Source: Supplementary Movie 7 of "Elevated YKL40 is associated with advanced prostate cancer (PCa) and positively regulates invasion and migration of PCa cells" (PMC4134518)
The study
The authors measure YKL40 in prostate cancer cell lines and patient tissue, then raise or lower it in LNCaP and C4-2B cells and test migration, Matrigel invasion and growth in soft agar.

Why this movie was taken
It belongs to the wound-healing migration assay on C4-2B cells, a castration-resistant, bone-metastatic derivative of LNCaP. The text pairs Movies 7 and 8 for the overexpression comparison: cells stably expressing red fluorescent protein (RFP, control) versus cells overexpressing YKL40 (YKL.OE). Which of the two this file shows is not stated; by order it is probably the RFP control. A confluent monolayer in a 96-well plate was treated with mitomycin C to block proliferation, scratched with a pin tool, and imaged in an IncuCyte incubator microscope (10×) every 2 h; the printed clock runs from day 0 to day 2. Single panel, greyscale, no fluorescence reporter shown. The central vertical band is the scratch; the dark speckled sides appear to be a software overlay on the area outside it (not explained in the paper). Scale bar printed, hard to read, probably 300 µm.

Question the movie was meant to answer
Do cells enter the scratched area over two days, and if so how, from where and how far?

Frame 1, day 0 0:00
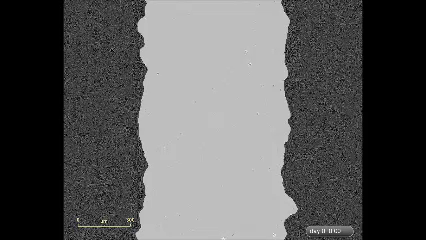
C4-2B cells are prostate carcinoma cells that keep some epithelial character, and in a confluent sheet their neighbours restrain them. The scratch removes those neighbours along two fronts. In other wounded monolayers, cells at such a free edge polarise, push actin-driven lamellipodia onto the bare surface and pull on adhesions behind them, advancing as a sheet if cell–cell junctions hold or as single cells if they loosen. Mitomycin C blocks division, so any filling should come mainly from spreading and migration. YKL40 is a secreted glycoprotein, so overexpressing cells could act on themselves and on neighbours through the shared medium. Whether this well holds the RFP control or the overexpressing cells is not stated, so its motility should not be taken as the baseline.

At time zero the monolayer has just been cut and no response is visible. The lane between the fronts is essentially cell-free, with only scattered specks, probably debris or stray detached cells. It is roughly 800 µm wide if the bar is 300 µm, dozens of cell diameters, so the fronts cannot meet without sustained migration. Their scallops and one deeper notch probably record where the pin tore away clumps of adherent cells, rather than protrusion. The overlay hides individual cells behind the fronts, so their shape and junctions cannot be judged.

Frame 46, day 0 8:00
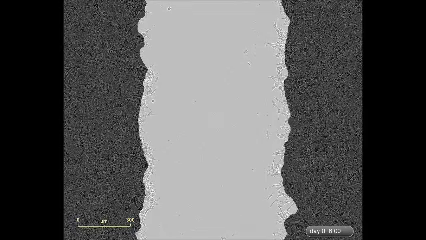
The C4-2B cells have begun to move into the scratch from both fronts, and the advance starts quickly and keeps going. Within 2 h, patches of textured cell material lie beyond the original cut line, and by 4 h they form a rim along most of both edges. By this frame, which the 2 h clock sequence places at 6 h, the rims typically reach about 60–75 µm and in places 100 µm, some 10–15 µm more than at 4 h. That steady gain of roughly 10 µm/h is probably edge cells flattening and protruding into free space at first, with crawling and followers from the sheet adding to it.

The fronts advance unevenly. One side carries a fairly compact rim, while the opposite side sends out thin, finger-like processes, probably elongated edge cells or their actin-driven extensions probing the substrate. The upper scallops of the compact side stay almost bare, so local readiness differs. No cells have clearly detached, and the lane's middle remains empty. The overlay edge has not moved, so it marks the original wound rather than the current cell front.

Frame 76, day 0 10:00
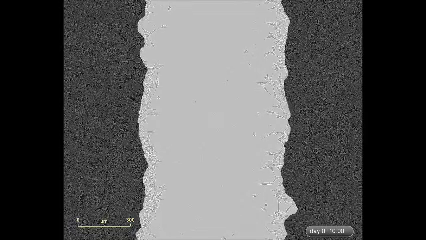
The C4-2B cells keep advancing from both fronts, which argues for sustained migration rather than edge cells simply relaxing into free space. Over these 4 h, the compact rim widens by about 15 µm and reaches roughly 100 µm in places. On the opposite side, the longest processes now reach about 150 µm past the cut, farther than one cell's flattening would probably carry the edge.

The two fronts still differ. The compact side moves as a dense band, probably with neighbours still in contact. The other side extends thin, branched strands with gaps between them, suggesting leading cells pull ahead while followers lag. A few small bodies lie just beyond these strands; they could be loosened cells or the tips of faint processes.

Cells have now entered the uppermost scallop, but the one below and much of the deep notch remain sparse, perhaps because fewer cells border them. The centre of the lane is still empty.

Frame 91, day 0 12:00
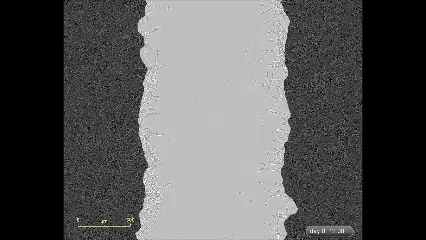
The C4-2B cells on the compact front are now also sending out leaders, so the contrast I drew between the two sides is weakening. The dense rim there still moves forward, by roughly 10 µm in these 2 h, while several thin strands project from it to roughly 130–170 µm past the cut. One has grown where only a short streak lay before. Probably a few edge cells have polarised and elongated, pulling ahead of neighbours that still hold together. Strands also cross the second upper scallop, which was nearly bare, so that stretch of edge was slow to respond rather than unable to.

On the opposite front, the network gains more, some 15–20 µm, as its strands thicken and lengthen. Off the deep notch, small bodies now lie farther out, the farthest about 250 µm from the cut. They could be single cells that have loosened and crawled ahead, but 2 h sampling cannot prove they are the same bodies seen earlier. Two mid-lane specks have not moved, as expected of debris. The notch itself remains sparse.

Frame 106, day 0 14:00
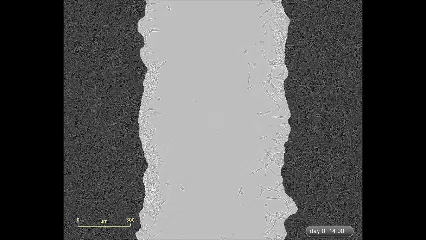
The C4-2B cells now migrate increasingly as individuals, while the bulk of each front gains little ground. Off the lower compact front, a strand still joined to the rim at 12 h has been replaced by separate fragments, including an elongated body about 200 µm past the cut. Probably a leader has broken contact and crawled on, although 2 h sampling cannot prove it is the same cell. Elsewhere on this front, one strand is no longer distinct while the rim thickens, so protrusions may retract or be caught up by followers.

The opposite front is looser. Its outlying bodies change shape and orientation, one lying nearly parallel to the edge, which suggests exploratory turning rather than straight advance. The outermost body off the deep notch stays about 250 µm out but becomes angular, as a spreading cell would, favouring a live cell over debris. Strands now also cross the notch's mouth, so it too is being colonised late.

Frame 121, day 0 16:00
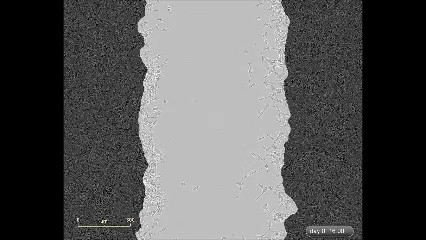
The C4-2B fronts gain little bulk ground, and most of the progress comes from leader cells that crawl or stretch out ahead. Off the lower compact front, two detached bodies lay up to about 240 µm past the cut; two now lie farther out, the leading one near 300 µm. If they are the same cells, each covered roughly 80–100 µm in 2 h, faster than anything else here, though a newcomer replacing one of them is possible. The rim behind them barely widens, and a mid-front strand gives way to curved processes nearer the rim, supporting retraction or reorientation.

On the opposite front, a strand lengthens toward the outlying body off the notch, which now has a long trailing process, so the two nearly touch. Probably both cells elongated, which strengthens the case that the outlier is alive. A star-shaped cell replaces the straight strands at the notch's mouth, consistent with probing in several directions. The notch's interior and the mid-lane remain open.

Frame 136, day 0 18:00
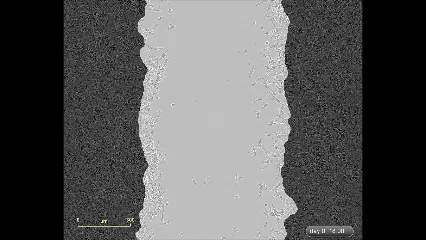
The C4-2B cells keep dispersing as individuals, while followers fill in behind the leaders. The two detached cells off the lower compact front both lie about 60 µm farther out, the leading one near 360 µm past the cut. Because they keep similar spacing and direction, they are probably the same pair, showing persistent crawling at roughly 30 µm/h. The compact rim gains only some 20–40 µm in places, mostly where gaps between curved processes close up, so it is still far slower than its leaders.

On the opposite front, the long strand and the outlier's trailing process are gone, leaving a compact branched body and a separate rounded one. Probably extended cells retracted, so the earlier near-contact was transient. Other rounded bodies appear there and off the compact front; they could be weakly attached, dying, or occasionally escaping the mitomycin block. Cells now crowd the notch's mouth, though its deepest pocket stays sparse.

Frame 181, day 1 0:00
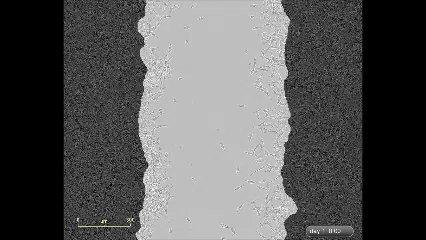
The C4-2B cells scatter further into the gap, but the most advanced ones do not hold a straight course. The leading cell of the detached pair seems to cross to nearly 480 µm past the cut by 22 h, past mid-lane, then turns and runs along the lane. Its companion stalls soon after 18 h, so the two part. With no neighbours to orient them, isolated cells probably repolarise freely, so speed does not translate into closure.

Release of single cells is also more widespread. Off the upper scallops, slow to fill at first, several elongated cells have detached and reach about 300 µm out. Opposite, a mid-front cell has moved clear, and new elongated cells point outward from the notch, whose deepest pocket is now largely occupied.

Meanwhile the bulk keeps pace: over these 6 h the compact rim gains about 25 µm and frays into short projections, and the looser opposite network gains some 35–45 µm as followers fill between its strands. At 24 h a wide gap still separates the two, so migration has seeded the lane rather than closed it.

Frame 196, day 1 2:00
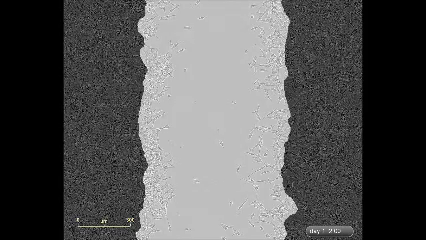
The C4-2B cells reshuffle ahead of the fronts more than they advance, with outward crawling partly offset by pulling back. On the compact front, the rim gains at most about 20 µm and the mid-front process lengthens little, though its base looks thicker, as if a follower is moving up beside it. A small body nearby now lies closer to the rim; if it is the same cell, it reversed, which fits free repolarisation. Off the upper scallops, an elongated cell now lies clear of the front.

Opposite, a mid-front cell has moved some 50 µm farther into the lane, and a new body appears about 330 µm out from the notch. The long strand above the notch shortens by roughly 70 µm, and a separate body appears near it; probably its leading cell retracted or broke away. The farthest mid-lane cell shifts only about 20 µm, so its earlier fast run has paused. Scattering continues without closure.

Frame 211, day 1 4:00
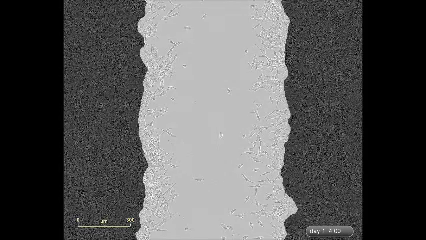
The C4-2B cells keep turning over their positions, and the isolated mid-lane cells move along the lane rather than across it. The farthest cell, nearly paused at the last frame, shifts roughly 50 µm along the lane and becomes rounder and brighter. It may have partly released its adhesions before repolarising, though rounding could also mean stress or mitosis that escaped mitomycin C. A second mid-lane body lies about 70 µm from where one lay before; if it is the same cell, it moves mainly along the lane too. The lower compact front's former companion cell flattens and elongates almost in place.

On that front, the mid-front process now looks like a separate, oblique cell some 40 µm farther out, probably a leader that has let go, while off the second upper scallop cells join into a branched strand reaching about 220 µm from the cut. Opposite, the long strand above the notch has broken into separate bodies, while cells thicken the mid-front network behind its leaders. A star-shaped cell there reshapes its arms but barely travels. Both fronts still creep forward by roughly 10 µm, as followers close up behind the leaders.

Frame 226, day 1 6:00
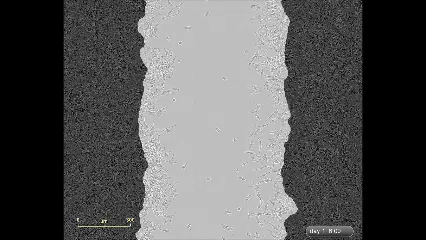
The C4-2B cells release more individuals into the lane while the compact front packs in behind them. The bright, rounded mid-lane cell is replaced by two bodies about 110 µm apart. They could be daughters of a division that escaped mitomycin C, but a small cell previously near the opposite front is no longer evident there and may have crawled in some 60 µm, so one rounded cell re-spreading beside a newcomer fits as well.

The lower former companion cell contracts into a compact body and moves roughly 50 µm across the lane, so travel along the lane is not a general rule, although another mid-lane cell does shift about 75 µm that way. On the compact front, the detached oblique cell pivots almost in place, supporting free repolarisation, and an elongated cell now lies about 220 µm out, probably newly released from the rim. Followers thicken the rim by perhaps 10–20 µm, notably near the second scallop. The opposite front rearranges its network without clear bulk gain.

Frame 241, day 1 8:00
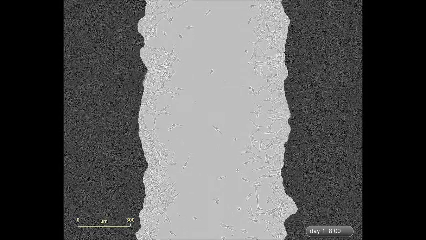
The isolated C4-2B cells are moving briskly but with no shared direction, so their travel adds little to closure. If they are the same cells, the upper mid-lane cell moves about 80 µm toward the compact front, while the lower former companion goes some 75 µm the opposite way. That argues against a strong common cue across the lane and fits self-polarised, random crawling. Of the two bodies that replaced the bright rounded cell, one elongates in place and the other stays compact and stationary. Re-spreading of one cell is thus supported for the first, but the second could be a daughter, a newcomer or debris.

On the opposite front, the long oblique strand breaks up and cells regroup into a curved, branching network, probably through retraction and new contacts between neighbours. A chain of cells persists off the notch as more cells fill in behind it. The compact front's oblique cell becomes longer and branched, but its rim gains no clear ground.

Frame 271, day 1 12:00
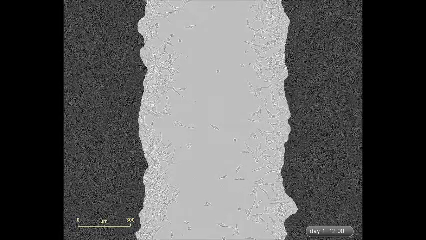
The C4-2B cells keep moving by cycles of stretching and contracting, and the upper part of the opposite front gains some ground as outward-pointing strands lengthen there, by roughly 20–40 µm. The elongated cell released earlier from the lower compact front stays nearly still for 2 h, then a compact body lies about 80 µm along the lane. It is probably the same cell, having released its rear and recoiled. The lower former companion holds its new place, shifting only some 10 µm over these 4 h, so its fast crossing has given way to a pause. Another cell, probably shed earlier from the notch side, does travel: it stretches, then shortens some 50 µm nearer the compact front.

A rounded body above the notch elongates almost in place, so at least some rounded bodies are live cells that can re-spread, although another off the notch stays round. The small mid-lane body beside the re-spread cell stays compact and immobile, which fits debris or a non-motile cell better than active migration. Opposite, the curved network opens into outward-pointing cells, so its contacts were transient. Off the compact front, the branched cell becomes an elongated chain reaching farther out, possibly two cells. The lane's centre remains open.

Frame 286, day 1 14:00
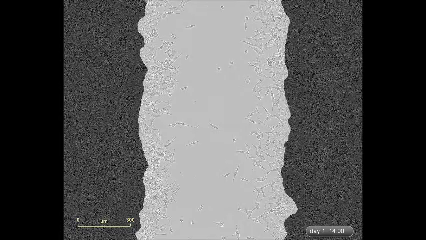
The C4-2B cells continue their stretch-and-contract cycles, with some crossing into the lane and others falling back. Off the lower compact front, the compact cell, probably the one that had just recoiled, re-extends to about 60 µm long and shifts outward by some 20 µm, as expected if its shortening was part of crawling rather than death. Higher on that front, a branched leader is replaced by a small body lying clear of the rim, so its rear probably let go. The cell that had been crossing from the notch side moves another 45 µm or so toward the compact front, showing that isolated cells can hold a direction for a few hours, while the lower former companion drifts only about 20 µm the opposite way.

From the opposite front, one cell probably crawls about 60 µm into the upper lane. Forked leaders push out roughly 20 µm nearby, but another pulls back and a body off the notch retreats. Neither front's bulk clearly advances.

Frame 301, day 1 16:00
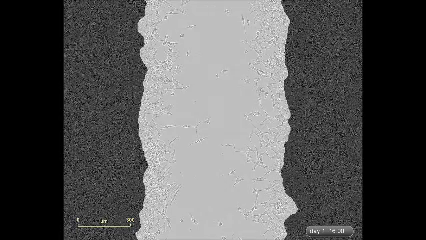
The C4-2B cells are reconnecting as well as scattering, so contact between leaders and the sheet is reversible. Mid-way along the compact front, the outlying chain now stretches back to the rim as a nearly continuous line about 200 µm long, and the isolated cell beyond it has moved some 50 µm back, almost touching its tip. Higher up, the small body that lay clear is now in line with a strand from the rim; either a follower reached it or it re-extended its rear. Two-hour sampling cannot separate these.

Two bodies in the upper lane have both shifted, by roughly 40 and 60 µm, and lie closer together, without forming a lasting pair yet.

Opposite, a leader strand reaches about 60 µm farther out. The small compact body that had stayed put just ahead of it for 8 h is no longer there, and an elongated segment about 80 µm long lies beside its former place. Probably that body was a live cell that re-spread, which would account for part of the strand's gain, although it may have detached while the leader extended. A forked cell gathers into a compact shape and bodies off the notch reorient. Neither front's bulk clearly advances.

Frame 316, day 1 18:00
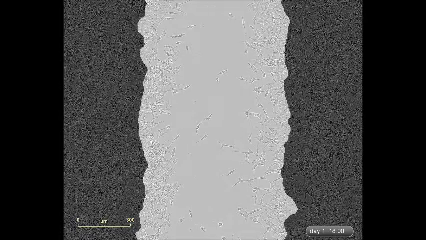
The C4-2B cells make and break contacts within single 2 h intervals, so the reconnection I described at the last frame was brief. On the compact front, the nearly continuous line to the rim is gone. Its outer end survives as two elongated cells lying obliquely in mid-lane, while compact bodies lie nearer the rim. Probably the middle cells let go and recoiled, leaving the outer pair on its own.

The opposite front does the reverse: above the notch, outlying bodies and a short strand are replaced by a chain about 270 µm long reaching back to the sheet. Followers probably elongated toward the leader, though end-to-end alignment need not mean true junctions.

Off the upper compact front, a small body gives way to an elongated cell about 80 µm long, consistent with re-spreading. Near the lower end of the lane, two bodies now lie about 110 µm apart where one lay before; a newcomer or an escaped division could explain this. Neither front clearly gains bulk ground, and the lane remains open.

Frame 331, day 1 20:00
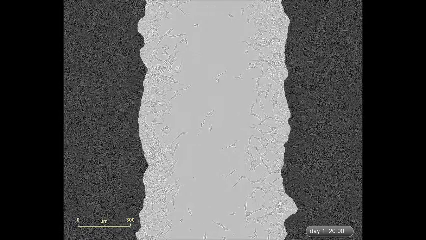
The C4-2B cells on the opposite front pull partly apart from their leaders and rearrange behind them into a looser, looped network, with little net advance. Mid-front, a chain that reached well into the lane leaves only its outer cell, now clear of the sheet; its inner members probably let go and recoiled. The long chain above the notch lasts better: its outer cells hold position while the inner link bows, so this connection has survived at least 2 h, longer than the earlier ones.

On the compact front, an oblique cell at the rim stretches to roughly 90 µm, its tip some 30 µm farther out. Higher up, an elongated cell shortens into a compact body, while others form a branched strand back toward the rim.

The oblique mid-lane pair barely travels. A nearby elongated cell is replaced by a compact body about 75 µm away, probably the same cell contracting as it crawled. Near the lower end, a rounded body gives way to an elongated cell, favouring re-spreading over death. The lane remains open.

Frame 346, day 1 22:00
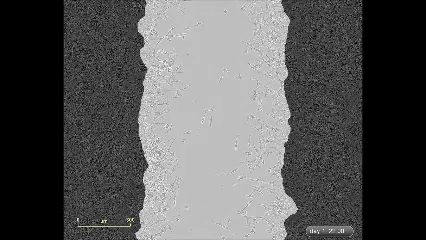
The C4-2B cells keep cycling between compact and stretched shapes, and the sheet fills in behind its leaders without a clear bulk advance. On the opposite front, much of the looped mid-front network gives way to shorter, more crowded cells, probably because links recoil and followers move into the gaps. The chain above the notch keeps its outer cells in place for a second interval, so contacts there are steadier than elsewhere. Off the notch, branched strands lengthen some 40 µm into the lane.

The cell just beyond that front swings from oblique to lying along the lane, about 80 µm long, consistent with repolarising rather than crossing. In mid-lane, the compact body beside the oblique pair stretches to roughly 70 µm, supporting a live cell in its contracted phase.

Off the upper compact front, an outlying body elongates about 40 µm farther out, its rear nearly in line with the branched strand. Nearly two days on, the lane is seeded but open.

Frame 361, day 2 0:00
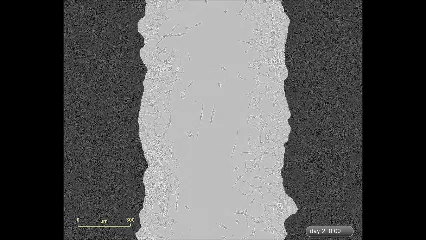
The C4-2B cells trade contacts again in this interval. Off the upper compact front, the outlying cell and the branched strand line up into a nearly continuous chain about 260 µm long, probably because follower and leader both stretched. Lower on that front, an oblique process disappears while bodies remain beyond it, suggesting a released rear. Above the notch, the chain breaks into shorter, crowded cells, so those contacts were less lasting than I suggested. Some outermost strands off the notch also pull back.

Two mid-lane cells now lie parallel along the lane, each about 100 µm long, and the cell just beyond the opposite front stretches to roughly 140 µm. None of this stretching brings the fronts together.

At two days, the dense bulk reaches roughly 160–200 µm from the compact side, and a looser network about 220 µm from the other, leaving some 400 µm seeded only with individuals. Scattering greatly outpaced closure, but any YKL40 effect needs the companion movie.

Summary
Scratching the monolayer freed C4-2B cells at two edges about 800 µm apart (bar assumed 300 µm). With mitomycin C limiting division, filling probably came mainly from spreading and migration. By 4–8 h edge cells had spread into the lane, one front as a compact rim, the other as thin strands. From 12–18 h leaders extended ahead and apparently detached; one pair probably crawled outward at about 30 µm/h. Those leaders did not keep their course: by 22–24 h the farthest had apparently turned along the lane. Meanwhile followers filled in, bringing the fronts to about 170–185 µm past the cuts by 28 h, roughly 6 µm/h. From then to 48 h, isolated cells stretched, contracted and wandered with no net direction, and chains formed and broke, while the fronts crept on by only about 30 µm, near 1.4 µm/h. About 400 µm stayed open except for individuals. Loose cohesion and unsteady direction probably explain why motile cells did not close the wound.

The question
The movie clearly shows that cells enter the scratch from both edges, but only partly shows how. At 0 h the lane is essentially empty; by 16 h both edges are occupied and detached bodies lie ahead. Cell texture covers about a third of the lane at 24 h and somewhat under half at 48 h, when the bulk or loose network reaches on average about 195 µm from the compact side and 215 µm from the other, with individuals in mid-lane. Entry therefore combines slow front spreading with single-cell scattering, without closure. Two-hour sampling leaves individual tracks uncertain, and the overlay hides cells behind the original edges. In the paired Movie 8 the fronts reach only about 125 µm and cover about 31% of a narrower, roughly 715 µm scratch. This well therefore fills faster than its partner, but with one well each and neither identity stated, the difference cannot be assigned to YKL40, and the guess that this is the control is not safe.

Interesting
1. The fronts slow about fourfold after 28 h, although cells behind them become denser. Undirected wandering without division would slow in this way, because spreading then grows roughly with the square root of time; the covered area here grows as about the 0.6 power of time from 12 to 48 h. Scratch closure by another prostate line, PC-3, has been modelled as undirected cell diffusion plus proliferation [PMC4506581]. Falling pressure from the sheet or mitomycin damage could also contribute. I am confident of the slowing, not its cause. Track labelled nuclei at several mitomycin doses and starting densities, with a viability dye.

2. At 48 h most elongated isolated cells lie along the lane, whereas at 32–40 h most lay across it or obliquely. Fixed scratch grooves would be expected to align cells throughout, so chance or late repolarisation is as plausible; confidence is low with so few cells. Compare orientations over time in pin scratches and removable-insert gaps, and image the substrate.

3. Chains linking leaders to the sheet, such as the line about 200 µm long at day 1 16:00, often vanish within 2–4 h, although one above the notch kept its outer cells in place for at least 4 h. Weak, reversible adhesion could allow followers to join leaders briefly. The turnover is moderately certain; junctions are unproven. Image labelled cadherin and membranes every few minutes, then perturb adhesion.

